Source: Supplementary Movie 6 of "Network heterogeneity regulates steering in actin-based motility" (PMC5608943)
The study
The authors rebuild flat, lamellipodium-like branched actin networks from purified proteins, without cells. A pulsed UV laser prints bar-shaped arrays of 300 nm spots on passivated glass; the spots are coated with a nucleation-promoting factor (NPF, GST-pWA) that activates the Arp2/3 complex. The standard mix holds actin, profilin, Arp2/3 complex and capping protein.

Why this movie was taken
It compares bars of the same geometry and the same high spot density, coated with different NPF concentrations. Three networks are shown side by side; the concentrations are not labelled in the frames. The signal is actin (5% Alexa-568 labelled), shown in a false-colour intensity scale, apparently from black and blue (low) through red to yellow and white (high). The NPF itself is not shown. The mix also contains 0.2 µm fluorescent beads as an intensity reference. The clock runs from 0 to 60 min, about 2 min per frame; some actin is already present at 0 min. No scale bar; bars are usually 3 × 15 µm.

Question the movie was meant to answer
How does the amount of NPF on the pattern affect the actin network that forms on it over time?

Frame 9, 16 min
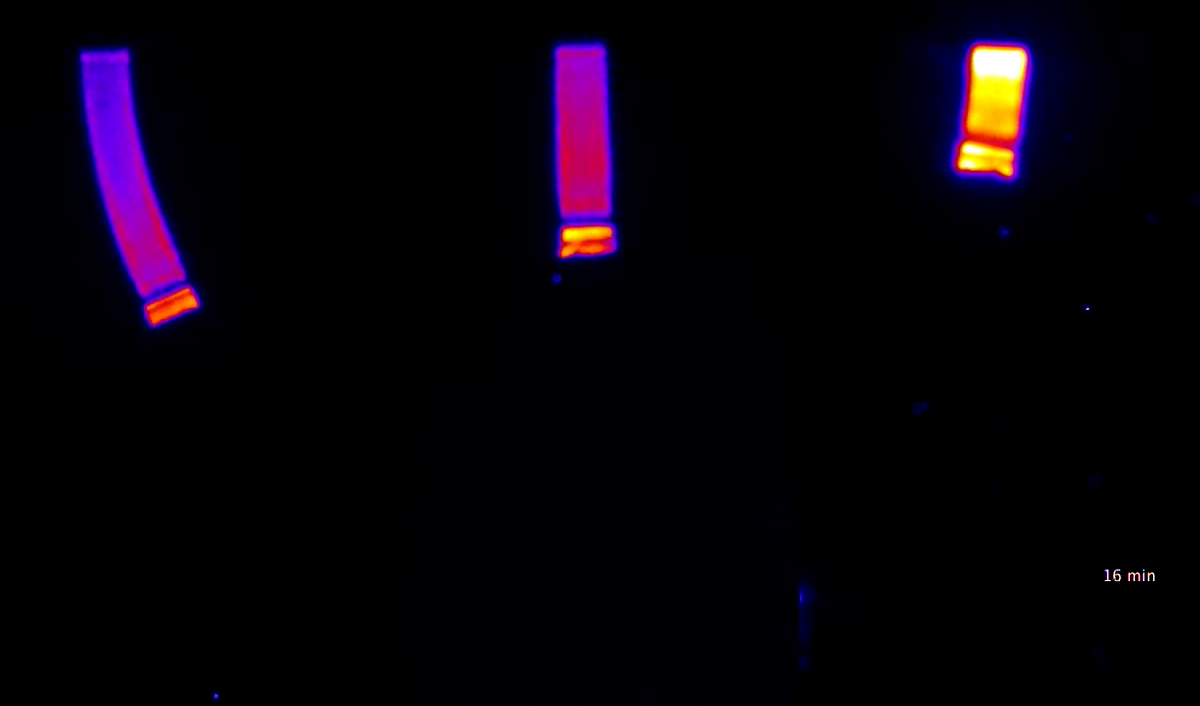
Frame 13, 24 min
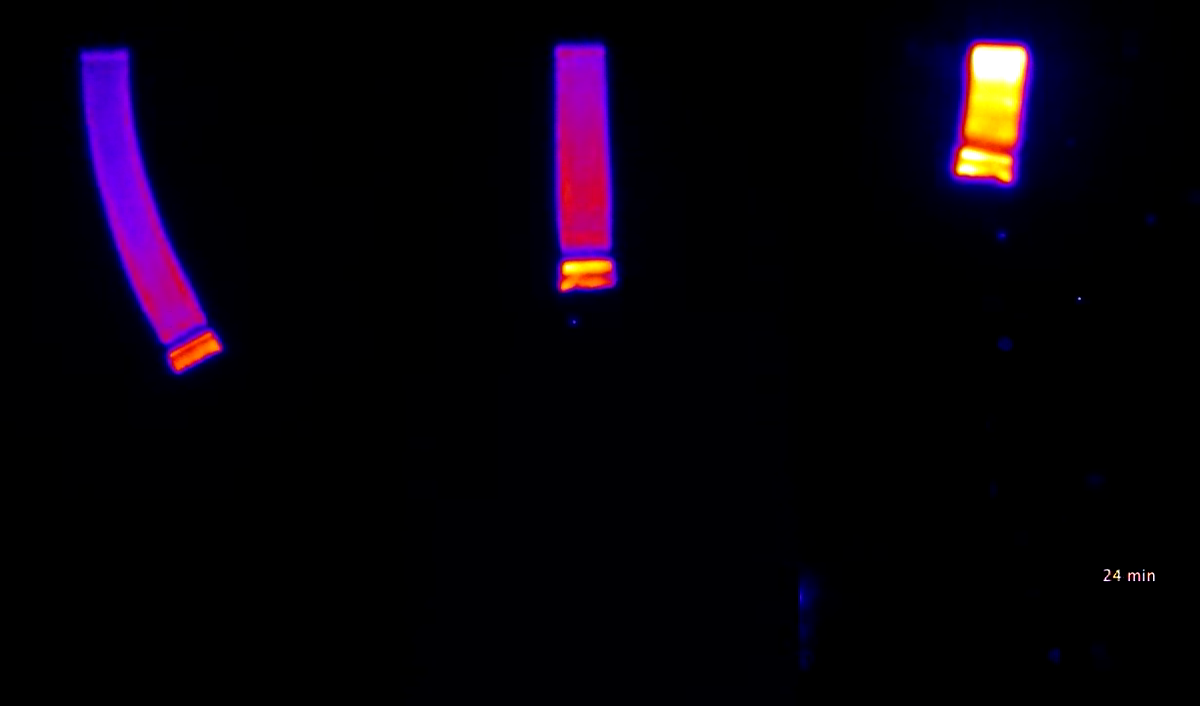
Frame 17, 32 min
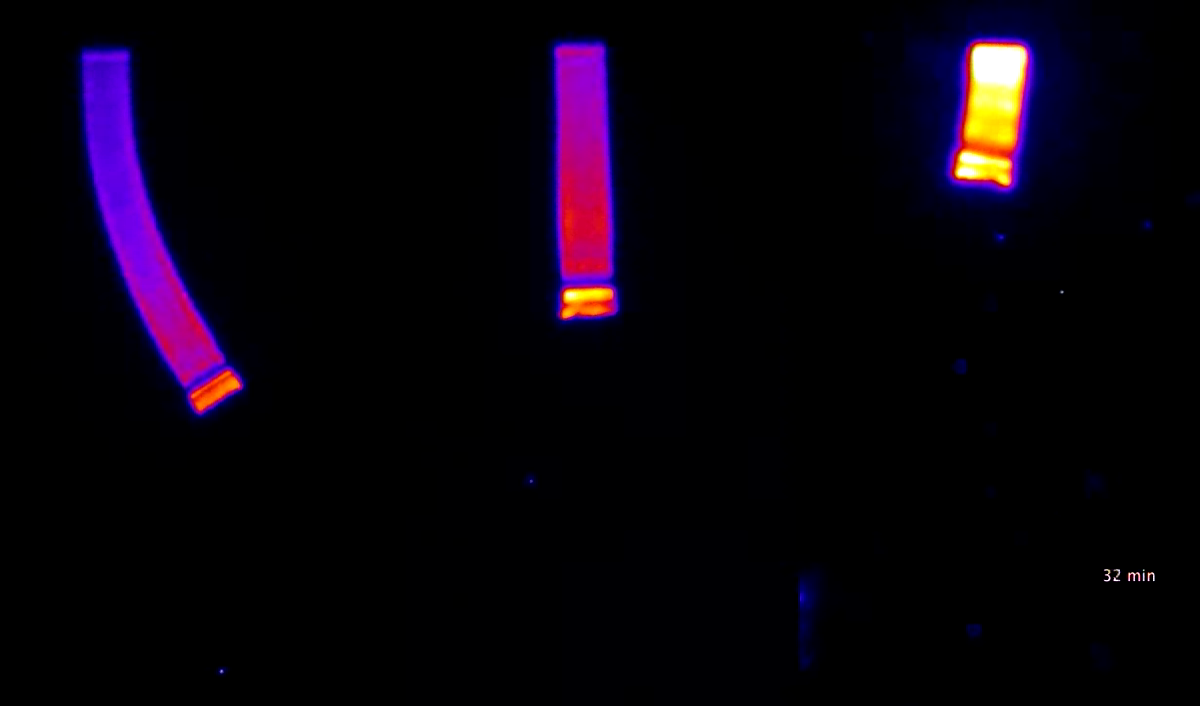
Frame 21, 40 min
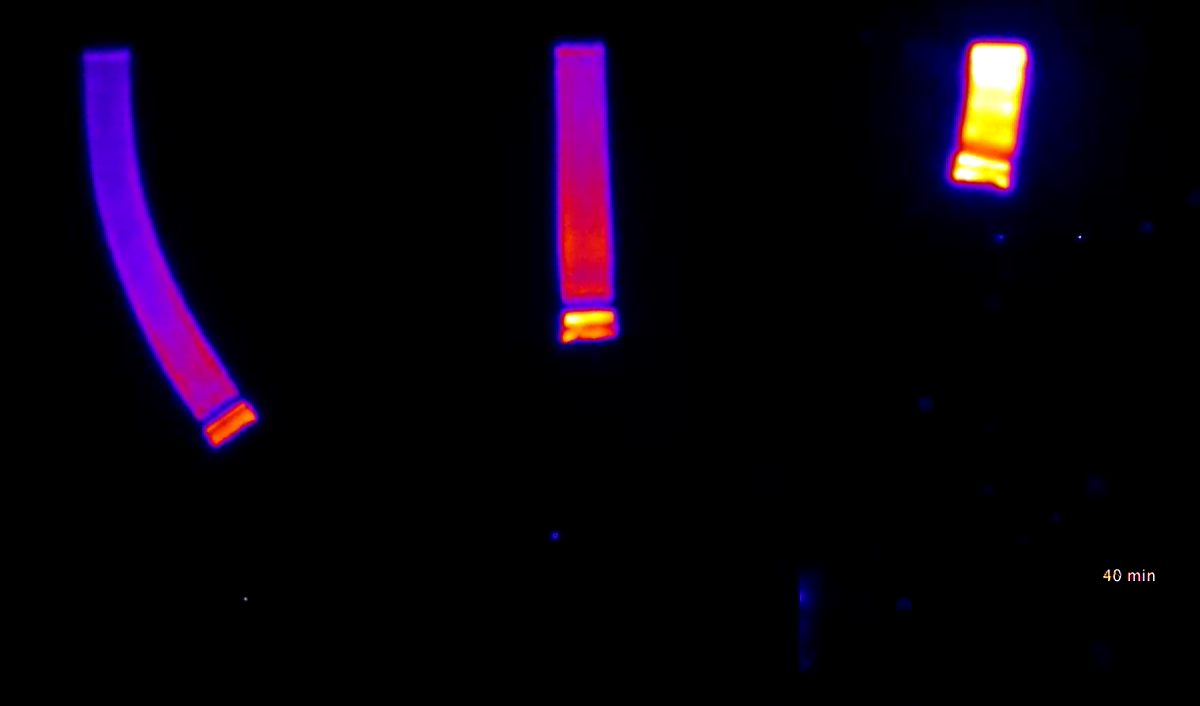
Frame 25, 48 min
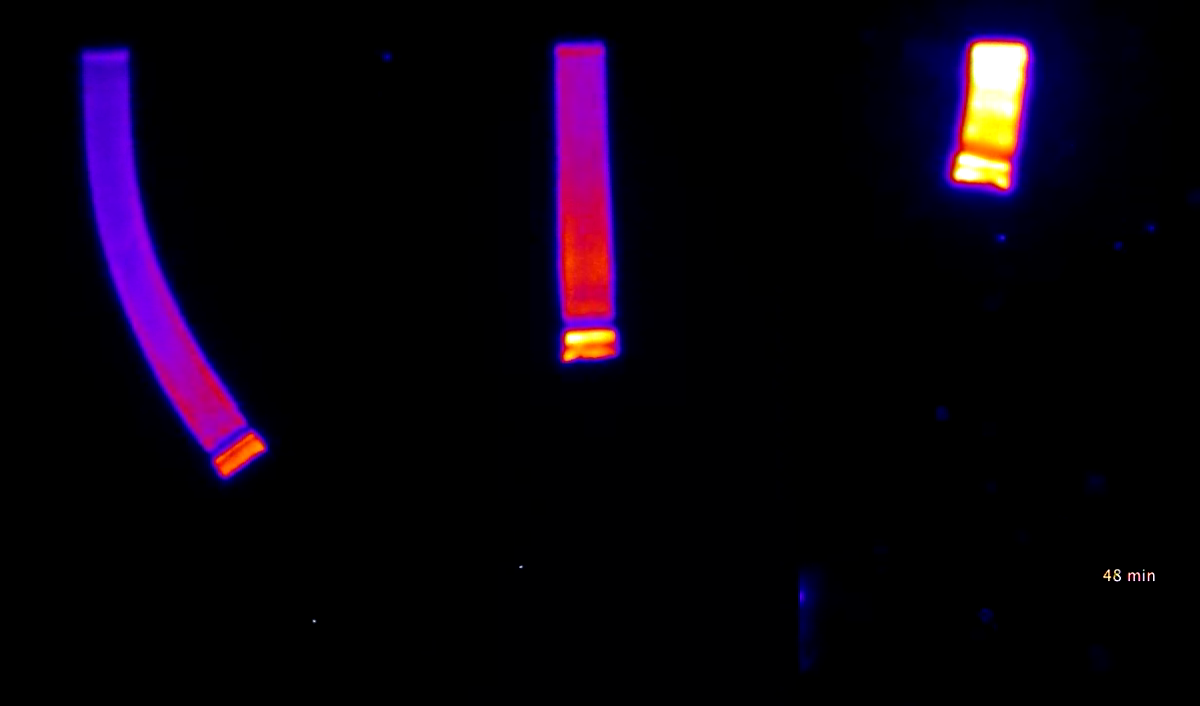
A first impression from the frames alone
The densest network stops moving outward while its actin signal keeps rising. Frames: the third end block makes most of its advance by about 16-24 min and shows none measurable after 48 min. Its saturated zone keeps lengthening to 60 min, and the gap before the block fills in. The two sparser networks still grow. Inference: actin incorporation has uncoupled from motion. New filaments may pack into the existing meshwork, thicken it vertically, or grow from uncapped ends in its interior. A gelled or jammed network at the NPF surface would explain both arrest and gain better than monomer shortage alone, because shortage should also stop the gain. Glare and saturation limit the claim.

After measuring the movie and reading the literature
Densest actin sheet nearly stops; brightening not tied
In one movie the densest lab-built actin sheet nearly stops lengthening while its fluorescence still creeps up, but a neighbouring sheet that keeps moving brightens by a similar fraction, so the brightening does not show that the dense sheet has jammed.

What this movie cannot decide comes first. Whether actin still enters the stalled sheet needs raw intensities, a late second colour and z-stacks. None is available, and only one network in one movie stalls.

An NPF-coated bar stays put while branched actin grows from it, pushing older network away. The bright end block and the dim gap behind it are material marks laid down early.

Seen: the densest network nearly stops. Its gap moved at 2.0 px/min in the first 12 minutes and 0.05 px/min in the last 12; the middle network slowed threefold and kept going. None of four other network movies shows such a stop, though a sparse network in Movie 7 slows strongly.

Seen: the signal rises. Material marks in the dense network gained about 30-40% over the hour, mostly while it moved. After 48 min the rise is 2-4%, comparable with the uncertainty of the one nearby bead. The lengthening white zone is a profile crossing the display ceiling; Fig. 4a shows apparently the same network on a dimmer scale, bright only at the bar. The gap's filling is partly glare: the halo grew 2.5-fold, the block 1.4-fold.

The key control is in the same movie. The moving middle network gained 33-37%, and its late percent rate (3.1-4.5 per 12 min) is at least comparable to the stalled network's (2.3-3.3). Brightening therefore cannot diagnose a jam. It is not universal either: of ten networks still lengthening, five gained at least 20% and five less.

One measurement goes against me. In the stalled network the body's late slope rose, from about 0.33 to 0.54-0.61 index/min, while motion halved. Block and gap slopes fell. Uncoupled assembly is thus unproven rather than excluded. The paper's two-colour test puts late actin only beside the bar, though not at this density.

Untested: why growth nearly stops. The paper attributes slow dense growth to monomer depletion, and plots slowing with time in methylcellulose (Supplementary Fig. 5f). Its 2D formula depends on time only logarithmically; I estimate about 16% slowing, against 97% here. A further brake is likely. Sheets about 4 µm thick in a 4.5 µm chamber make wall friction plausible, but the authors dismiss it. Fig. 3b shows long networks at higher NPF coating, so dose alone does not dictate arrest.

The source paper is the nearest known work. Beyond it, load slows and densifies branched networks (PMC9328761) and comets plateau when monomer runs out (PMC10152149). What is left as new is small: one near-arrest, and uneven brightening of old network. The near-arrest is real; the uncoupling inference is not supported.

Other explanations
A. Jam or gel with continuing assembly (first reader). For: near-zero motion, small positive late gain, body slope rising from 36-48 to 48-60 min. Against: similar percent gain in the moving middle network; late rise within bead uncertainty; with capping protein, late green actin entered only beside the bar (Supplementary Fig. 1b), though not at this density. 0.12.
B. Late rise wholly glare, saturation, focus or gain change. For: halo x2.5-2.8 against block x1.4; bead up late. Against: the middle network has little halo (3 to 8 at 8 px) yet gains in unsaturated parts. 0.3 (overlaps the best explanation).
C. Depletion alone causes the arrest. For: the paper's density, spacing and bar-size series. Against: formula [4] slows only logarithmically; in Fig. 3b a bar coated with more NPF (750 nM) still makes a long network (time not stated). 0.3.
D. Thickening to the chamber roof, then friction. For: sheets are drawn about 4 µm thick in a 4.5 µm chamber (Supplementary Fig. 5e); halo grows. Against: no z data here; width steady at 53-55 px; authors judge friction negligible. 0.15.
E. Light-driven severing making new ends: analogy only (PMC11957145), untested.

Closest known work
Nearest: PMC5608943 (source, opened). Same network; density lowers growth rate and speed declines with time (Supplementary Fig. 5f). Left as new: only that one dense network falls to about 3% of its starting speed, and that deposited material gains display intensity in some networks.
PMC9328761 (Li et al. 2022, passages opened): load slows branched networks to near stall and raises density. Differs: external AFM load, steady states, and per-network assembly rates fall with load.
PMC10152149 (Colin et al. 2023, passages opened): comet length plateaus after about 3 h in microwells by monomer exhaustion, linear for about 6 h in a flow chamber. Differs: tiny closed volume, bead comets.
PMC11957145 (passages opened): light-driven severing raises polymerization; analogy only.
PMC7148320 (abstract only): depletion feedback in dense treadmilling networks.

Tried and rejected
1. 'Brightening is general': rejected on counting; 5 of 10 moving networks gained at least 20%. Movie 3's other two networks were not usefully tracked in the material frame. 2. 'Gain and motion fade together': true for block and gap, false for the body after 48 min. 3. Total signal as a test of assembly: dense network clips and its halo grows. 4. Fixed-threshold edges, replaced by half-plateau and gap minimum; middle network's fixed-threshold length failed and was not used. 5. Bead as standard: too noisy. 6. Square-root growth: worse than exponential in both networks (dense rms 3.1 against 0.33 px). 7. First tracking of Movie 4's 15 µm bar gave -16% because it leaves the frame; redone. 8. Rescaling of the whole montage: sparse block changes only 5%; per-panel rescaling not excluded. 9. Movie 5 shows laser printing; no networks.

